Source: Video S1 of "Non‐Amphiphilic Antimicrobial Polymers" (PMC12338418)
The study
The authors make a library of positively charged copolymers that differ in polarity and hydrogen-bonding capacity, test them on bacteria and mammalian cells, and use model lipid membranes to study how they interact with membranes.

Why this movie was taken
It follows the binding of one polymer over time. The sample is cell-free: giant unilamellar vesicles (GUVs) with fluorescently labelled membranes, filmed by fluorescence microscopy while a labelled polymer is added. The polymer is a copolymer of methyl acrylamide (MAM) and the cationic monomer aminoethyl acrylamide, probably MAM70 (70% MAM). The colours are not explained; from the first frame, yellow-green is probably the membrane and cyan the polymer. The lipid mixture is not stated for this movie; it is probably the E. coli membrane mimic. Single panel, 124 frames. The red clock runs from 0 to 15:53.740, read as min:s (about 7.8 s per frame if evenly spaced). The exact moment of polymer addition is not stated. No scale bar.

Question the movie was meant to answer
How does the polymer signal on the vesicles change over time, where is it found, and do the vesicles themselves change?

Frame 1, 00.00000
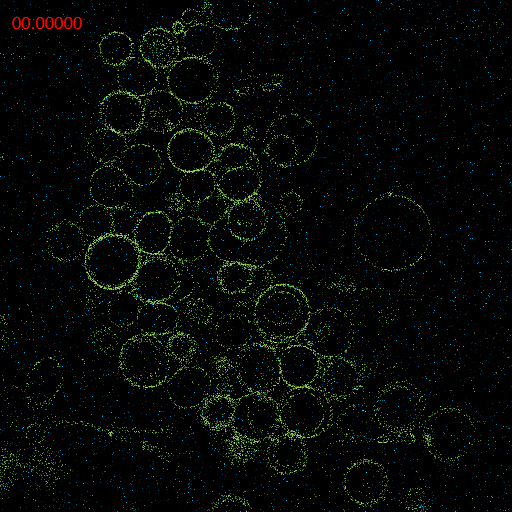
Each vesicle here is a cell-sized sac of lipid, whose bilayer seals an aqueous lumen off from the bath. With no proteins, wall or metabolism, it tests only what a polymer can do to lipids. If the mixture is the E. coli mimic, as is likely, anionic lipids such as phosphatidylglycerol give the surface a negative charge. The copolymer's protonated amines should be drawn to that charge, while its methyl acrylamide units add polarity and hydrogen bonding that could help it settle among the headgroups. The experiment asks whether the polymer stays in solution, coats the bilayer, crosses it, or makes vesicles stick, leak or burst.

At this point the membranes are intact and essentially bare. The membrane label traces closed, mostly round outlines, many crowded together and some enclosing smaller vesicles; brighter rims may be multilamellar. The polymer channel holds only sparse specks, with no enrichment along any rim. Similar specks lie inside the lumens and outside, so they are probably mostly detector noise, although dilute polymer cannot be excluded. Polymer has therefore either not arrived or not yet bound detectably. The close packing predates any visible binding, so contact alone cannot later be read as polymer-driven aggregation.

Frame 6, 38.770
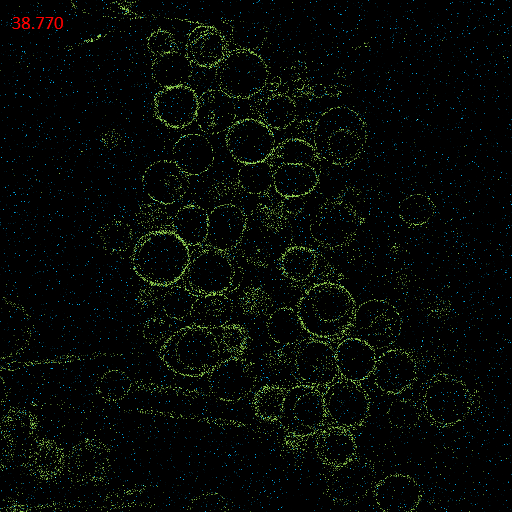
The membranes still carry no detectable polymer. No vesicle rim or contact zone is enriched in polymer signal, and the sparse specks stay similar inside and outside, so binding has not visibly begun. What acts on the vesicles now is probably flow in the bath. The packed group holds nearly still and then, late in the interval, shifts sideways while most neighbours keep their places, whereas loose vesicles come and go. This cohesion without bound polymer suggests weak pre-existing adhesion or settling, or simply shared flow. Polymer addition could have stirred the bath, but the movie does not establish that.

The long membrane lines are probably vesicles swept along during the scan rather than tubules pulled from bilayers. The large solitary vesicle appears to drift toward the group, its outline becoming smaller and blurrier. Movement out of its equatorial plane explains this more simply than shrinkage. Most packed vesicles remain round and closed, with no clear rupture or fusion.

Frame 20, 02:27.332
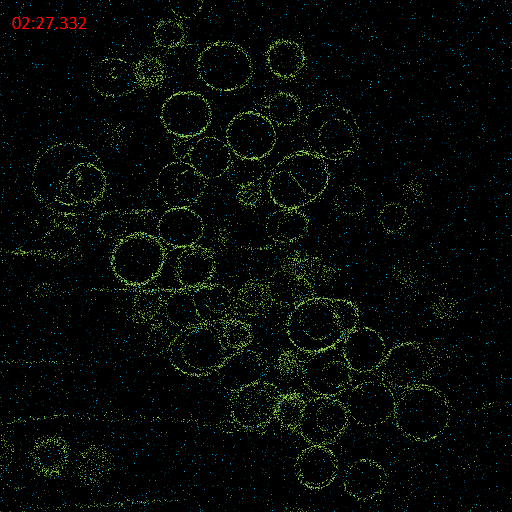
Polymer is probably starting to reach the bath, although no membrane holds it yet. From about 02:04 the sparse polymer signal in open bath creeps up, by roughly a tenth by now, while the membrane channel's background there does not rise. Slow detector drift could mimic this. No rim or contact is enriched, so any dilute polymer has not bound detectably.

Two tightly pressed vesicles in the packed group share a rounded outer contour crossed by a membrane septum. Their outline looks notched at 00:38, but the same contour and septum were already visible before then, so the pair is probably rolling rather than newly joining. The septum swings to an oblique angle and its visible length rises and falls: it spans rim to rim at 02:19 and looks shorter again now. It is about as bright as a single rim, which would fit a hemifusion diaphragm, the one bilayer left when outer leaflets merge, but overlap or uneven labelling could look alike. Because the pair precedes visible polymer, polymer need not have made it.

Elsewhere most vesicles stay closed as the group loosens and rearranges, and a large vesicle enclosing a smaller one has drifted in beside it. Bath flow probably explains this movement, which argues against strong polymer bridging so far.

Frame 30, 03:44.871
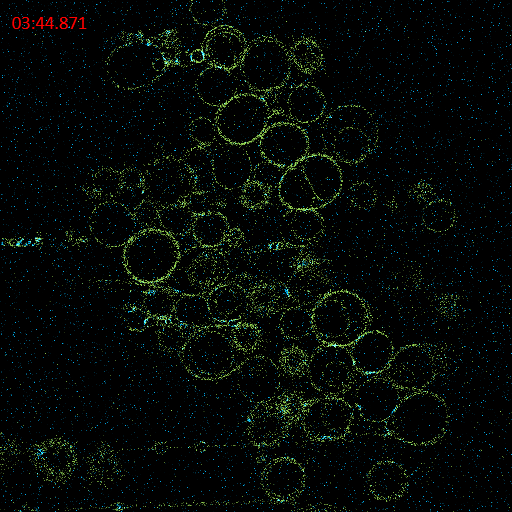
Polymer has now begun binding the membranes, in patches rather than as an even coat. A labelled streak enters at about 02:58, a strongly labelled small vesicle or clump drifts past the group at 03:06–03:14, and polymer signal appears on the group's vesicles from about 03:21. By now it marks short rim arcs, several vesicle contacts, and small vesicles or membrane fragments at the group's edge, while some large vesicles remain almost bare. Attraction between the polymer's amines and anionic lipids probably drives this. Uneven delivery, local clustering of those lipids, or adhering polymer–lipid aggregates could explain the patches. Small coated rings are marked on the same two opposite sides, so part of the patchiness probably reflects dye orientation relative to the light. At contacts, polymer may bridge two bilayers, though two membranes in one place also give more signal.

Lumens show no clear enrichment, and most vesicles stay round and closed, so binding has not caused obvious bursting. Several upper vesicles pressed together before polymer was visible on them, so bridging need not explain that packing.

The joined pair's septum spans rim to rim, gently curved and without polymer: the vesicles remain two compartments, adhered or hemifused.

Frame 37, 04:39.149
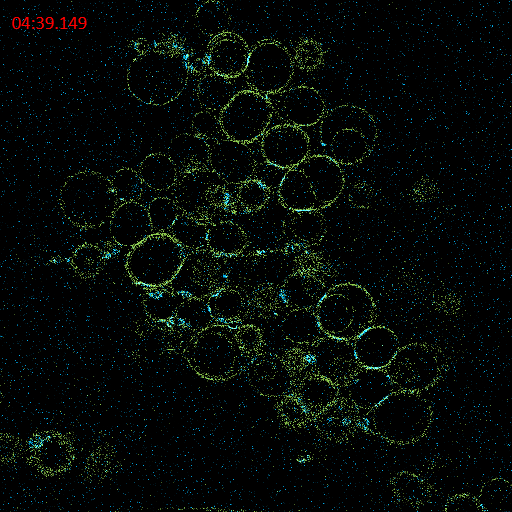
Polymer binding is building up, still as patches: the polymer-marked membrane area has grown roughly threefold since 03:44, and rim arcs that were short or barely marked have lengthened and strengthened, especially on adjoining vesicles in the lower part of the group. More contacts and small clumps now carry signal. Polymer is probably accumulating on anionic lipids faster than it leaves. In a fluid bilayer, freely diffusing chains should even out around the rim, so persistent arcs suggest polymer held at contacts, in lipid clusters, or in adhering aggregates; uneven supply and dye orientation could also contribute.

The clearly enclosed vesicles show no convincing polymer coat. Lumens are no brighter than the bath, but the bath itself has brightened only slightly, and the lumens have brightened a little too, so this comparison cannot yet tell exclusion from entry. The paired vesicles' septum stays unlabelled while parts of their outer rim gain polymer. That could mean little polymer reaches the septum, but other rims without an outside neighbour are also bare.

A large vesicle drifts in and settles against the group's left edge with little polymer at its contacts, so capture by bridging is unproven. Most vesicles remain round and closed.

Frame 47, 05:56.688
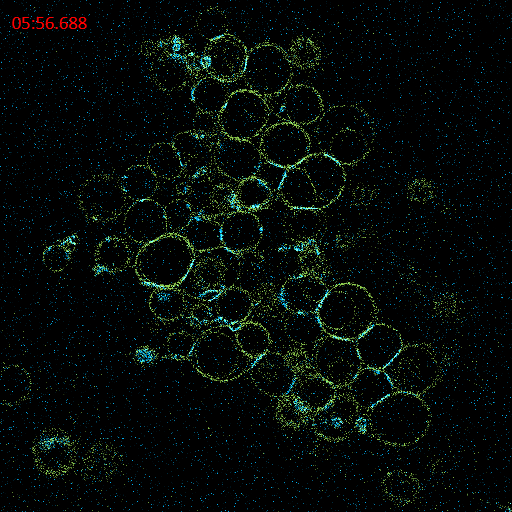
Bound polymer keeps increasing, its marked area about doubling since 04:39, and it is increasingly held where membranes meet. Several vesicles in the lower right of the group now share continuous polymer-marked borders, while much of their free rim stays weakly labelled. The contact between two mid-group vesicles also strengthens and persists. This supports contact retention over uneven supply alone: a cationic chain between two anionic bilayers can bind both and would escape more slowly. The contrast is also more than two stacked membranes would give, because the paired vesicles' free rim remains at background polymer level. Arcs on apparently free rims show that contact may not be the whole explanation.

Polymer-rich clumps or small coated vesicles arrive at the left edge, and one remains beside a lower vesicle, so polymer also arrives already attached to other membrane. The left-hand vesicles shift inward together, consistent with bridging tightening the group, although flow could do the same.

Lumens are no brighter than the bath, and enclosed vesicles and the pair's septum remain essentially unlabelled. Because single rims facing outward are also nearly bare, this does not show that bilayers exclude polymer. Two large left-side vesicles shrink and fade, probably by leaving the focal plane; no rupture is evident.

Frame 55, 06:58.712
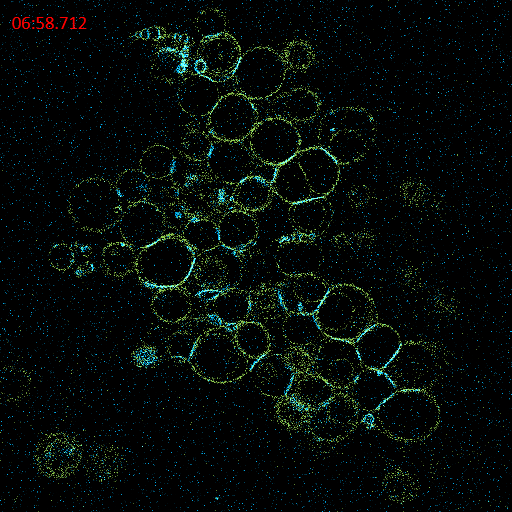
The strongest polymer signal stays held where bilayers press together, and bound polymer still rises, by about a quarter in the last minute, more slowly than before. In the lower right, the shared borders remain continuous and sharp while the outward-facing rims stay weakly marked, as expected if chains attached to two anionic membranes rarely let go.

Some arcs that looked free are contacts. As vesicles below the paired vesicles come more clearly into the focal plane, the pair's marked lower edge proves to face one of them, and a nearby isolated polymer strip lies along the border between two. This strengthens the case for bridging. Doubled membrane alone would give only about twice a free rim's signal, and free rims here stay close to background.

Small vesicles at the upper-left and lower-right edges carry nearly complete coats, perhaps because they met more polymer or have different lipids. Between about 06:35 and 06:51 the upper vesicles shift and repack while many marked contacts persist, so adhesion holds but still allows sliding. Lumens and the pair's septum remain unenriched, and no rupture is evident.

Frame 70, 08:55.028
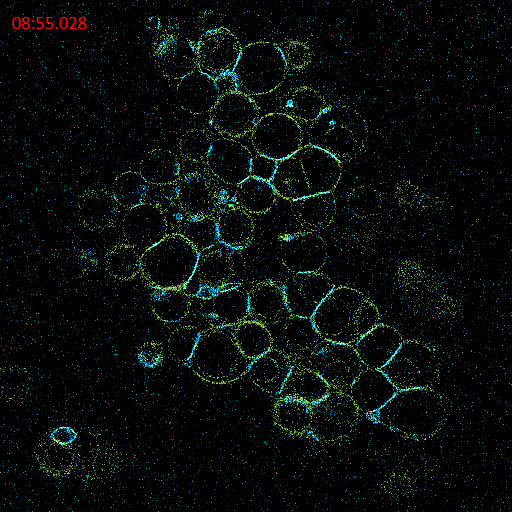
Adhesion is now reshaping the vesicles. In the lower right, neighbours press polymer-marked borders into straighter walls that meet at corners, making the group look more like a foam while outward-facing rims stay rounded and weakly labelled. Flat walls mean the energy gained by sticking can compete with membrane tension, and polymer bridges probably supply much of that gain. The slow, stepwise spread suggests that contacts grow as more chains bind: total marked area is up by about another quarter, although crowding or osmotic slackening of the vesicles could contribute to the shapes.

Beside the paired vesicles, a small four-sided compartment that already had polymer on parts of its border is marked on all four sides from about 07:37. It is probably a small vesicle squeezed between neighbours, since membranes facing open bath hold little polymer, though a gap enclosed by membranes would look similar.

Away from the group, polymer has sat as a blurred patch on a large solitary vesicle since about 03:44. By about 08:16 it resolves into a small coated vesicle, lens-shaped against the large one, as it enters the focal plane. Its flattened shape fits adhesion, but the meeting itself was not seen. The pair's septum remains essentially unlabelled, lumens show no clear enrichment, and no rupture is evident.

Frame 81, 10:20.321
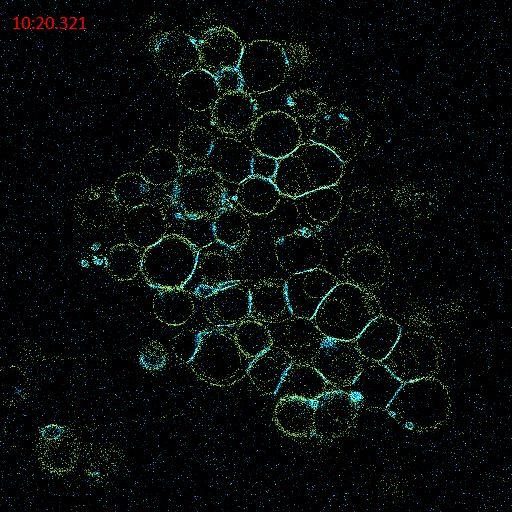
The polymer-glued foam mostly keeps its layout, while small polymer-rich vesicles and clumps keep collecting on its surface and in its gaps. Most lower-right walls persist with little further gain in signal, although polymer-marked area across the group still grows by about a fifth. Those walls are therefore probably near saturation rather than starved of polymer. Between about 09:34 and 09:49 the lower-right vesicles shift locally: walls swing to new angles, and a blurred coat on one rim resolves into small rings. One wall now bows toward its neighbour, as unequal pressures could cause, though a tilted plane could too.

Coated particles settle at the left edge by about 09:10 and stay. Polymer signal gathers beneath a large vesicle, and a bright clump sits between lower vesicles from about 09:49. Small vesicles have more surface for their volume and probably lose their place less easily once stuck; whether the clumps are polymer–lipid complexes is unresolved.

A large vesicle comes into view beside the group at about 09:26, still essentially uncoated, so binding remains uneven. The lens-shaped vesicle stays attached but looks rounder, so its shape may partly reflect the plane of section. The pair's septum is now faint, but it has faded and returned before, which argues against calling fusion. Lumens remain unenriched, without clear rupture.

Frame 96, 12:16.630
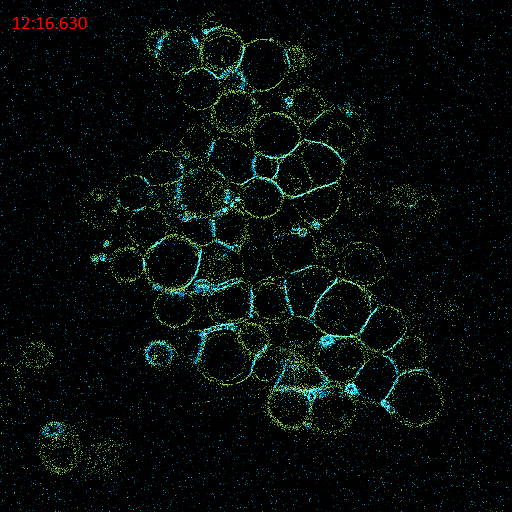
The adhered vesicles are still adjusting their contacts, and bound polymer follows the contacts more than the rims. In the lower right, one vesicle's outer wall is gently bowed and polymer-marked along its whole length until about 11:22. As its neighbour shrinks in this plane, the upper end of the wall is exposed: there the rim rounds up and loses most of its signal within about half a minute, while the remaining contact stays marked, though about a quarter dimmer. Polymer probably spreads or unbinds once the second membrane is gone, which supports bridging, although the dimming of the intact part shows that the changing focal plane contributes. Nearby, the rim above the two lowest vesicles gains polymer and straightens into a wall. The membrane speckle above it by now is probably a vesicle cap or a tilted contact face grazing the plane, not rupture.

Two small coated vesicles on a larger one's rim gather into its corner with a neighbour by about 10:59 and stay, probably because a groove offers more membrane to grip. A nearby clump sharpens into small rings, suggesting vesicles rather than solid complexes. The pair's septum is visible again and unlabelled, so separate compartments remain likelier than fusion. Lumens remain unenriched.

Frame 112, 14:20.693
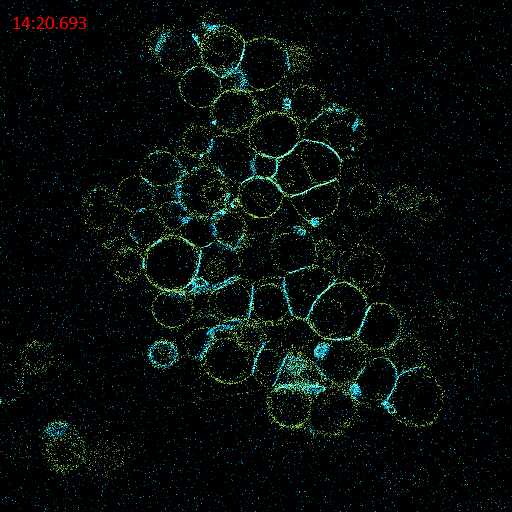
The adhered network is now close to a steady state: polymer-marked area grows by only a few percent, and most walls keep their position and strength. Bound chains therefore probably hold the bilayers together for minutes, or exchange without net loss. One large lower-right vesicle illustrates this: its lower wall, already marked at 12:16, carries a continuous polymer line throughout where it faces the vesicle below. The clump beside it opens into a hollow, coated ring between about 13:18 and 13:57, drifts off the wall, then looks filled again. It is therefore probably a small vesicle turning or shifting through the focal plane, not a solid complex.

Above the two lowest vesicles, the flat-sided area now holds polymer as well as membrane speckle. A tilted contact face shared with another vesicle fits this better than a grazed, uncontacted cap.

The coated particles at the left edge are lost from view, so they detached or left the plane. The pair's septum persists unlabelled, and lumens remain unenriched, without clear rupture.

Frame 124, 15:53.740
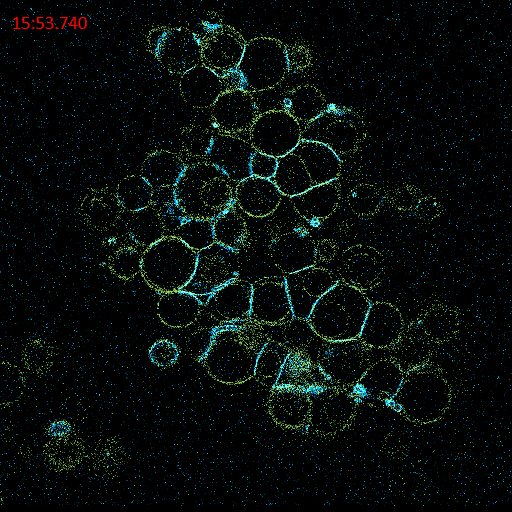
The adhered network ends near steady state: polymer remains held mainly at bilayer contacts, its total marked area no longer grows, and most straight, marked walls keep their position and strength. Bridging probably stabilises them, though lasting binding and continued exchange would look alike here.

Remaining changes are local. The coated small vesicle under the large lower-right vesicle fades to a faint blur by 14:36, so it most likely left the plane. Where coated rings sat between lower-left vesicles, thin polymer-marked walls now enclose a narrow three-cornered space; the small vesicles were probably squeezed, or the plane shifted. A lower-right vesicle shrinks and loses rim signal, probably partly through defocus, yet keeps a marked contact with its neighbour.

A solitary small vesicle keeps a nearly complete coat, so contact favours retention but is not required for binding. A vesicle inside the large, strongly marked one remains unlabelled, as does the pair's septum. That fits little polymer crossing, but lumens are about as bright as the bath, or only slightly darker, so exclusion is not shown. Over this movie the polymer binds and probably glues vesicles, without lumen enrichment or clear rupture.

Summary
Each GUV is a sealed lipid sac, so anything that happens here comes from polymer meeting bilayer. Attraction between the polymer's amines and anionic lipids probably drives binding, if the membrane is the E. coli mimic. At 0:00 the vesicles are crowded but carry no detectable polymer. The faint polymer-channel signal in the bath starts rising at about 02:04, probably as dilute polymer arrives. Polymer appears on the vesicles from about 03:21 and by 03:44 marks short rim arcs, contacts and clumps. By 06:58 it lies mainly along borders where bilayers meet, while many outward-facing rims stay near background, a contrast larger than doubled membrane would give. Chains bound to two membranes probably escape slowly and glue them together. Between about 07:00 and 10:20 marked contacts straighten and join at corners, so part of the group resembles a foam. Small coated vesicles and clumps also collect in its gaps. Binding keeps rising until about 12:30 and then levels off, with most walls persisting to 15:53. Lumens show no enrichment over the bath, and no rupture or fusion is established.

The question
The movie answers this partly. Polymer signal on the membranes is undetectable at 0:00, patchy at 03:44 and contact-centred at 06:58. The polymer-marked area doubles between 04:39 and 05:56, then grows ever more slowly, by about 17% from 10:20 to 15:53, nearly all of it before about 12:30. It sits on bilayers, especially between adjoining vesicles, and on small vesicles. Vesicles remain closed, but their contacts flatten and the group tightens and rearranges. Whether polymer enters is unresolved: lumens brighten slightly along with the bath and end equal to it or a little darker, and out-of-focus light could add to both. The binding rate constant cannot be obtained, because the addition time and concentration at the vesicles are unknown and vesicles shift through the focal plane. Polymer signal is also stronger on some rim orientations, so arc brightness is not a direct count of chains. Without a lumen dye slow leakage could be missed, and without an untreated control the shape changes cannot be firmly assigned to polymer.

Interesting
1. Polymer may need a second membrane to stay concentrated. Between about 11:22 and 11:53, the end of a wall losing its neighbour rounded up and lost most of its signal. Moderately sure, since the remaining contact also dimmed as focus changed. Test: pull apart two adhered GUVs with micropipettes while recording polymer, and bleach contacts and free rims to compare exchange.

2. The paired vesicles' septum stays unlabelled to 15:53 although their contacts with outside neighbours are marked. The pair and its septum were there from the first frames, before visible binding, and the septum is about as bright as a single rim, so it may be a hemifusion diaphragm sealed from polymer. Sure of the missing label, unsure of the cause. Test: use leaflet-specific lipid dyes and a different lumen dye in each vesicle.

3. Some small vesicles carry nearly complete coats while large neighbours stay mostly bare, as beside the group at 15:53. They may differ in lipid composition or lamellarity, or have met more polymer. Low certainty on cause. Test: measure polymer per membrane signal against size in GUVs of defined composition, with polymer premixed evenly and circularly polarised excitation.

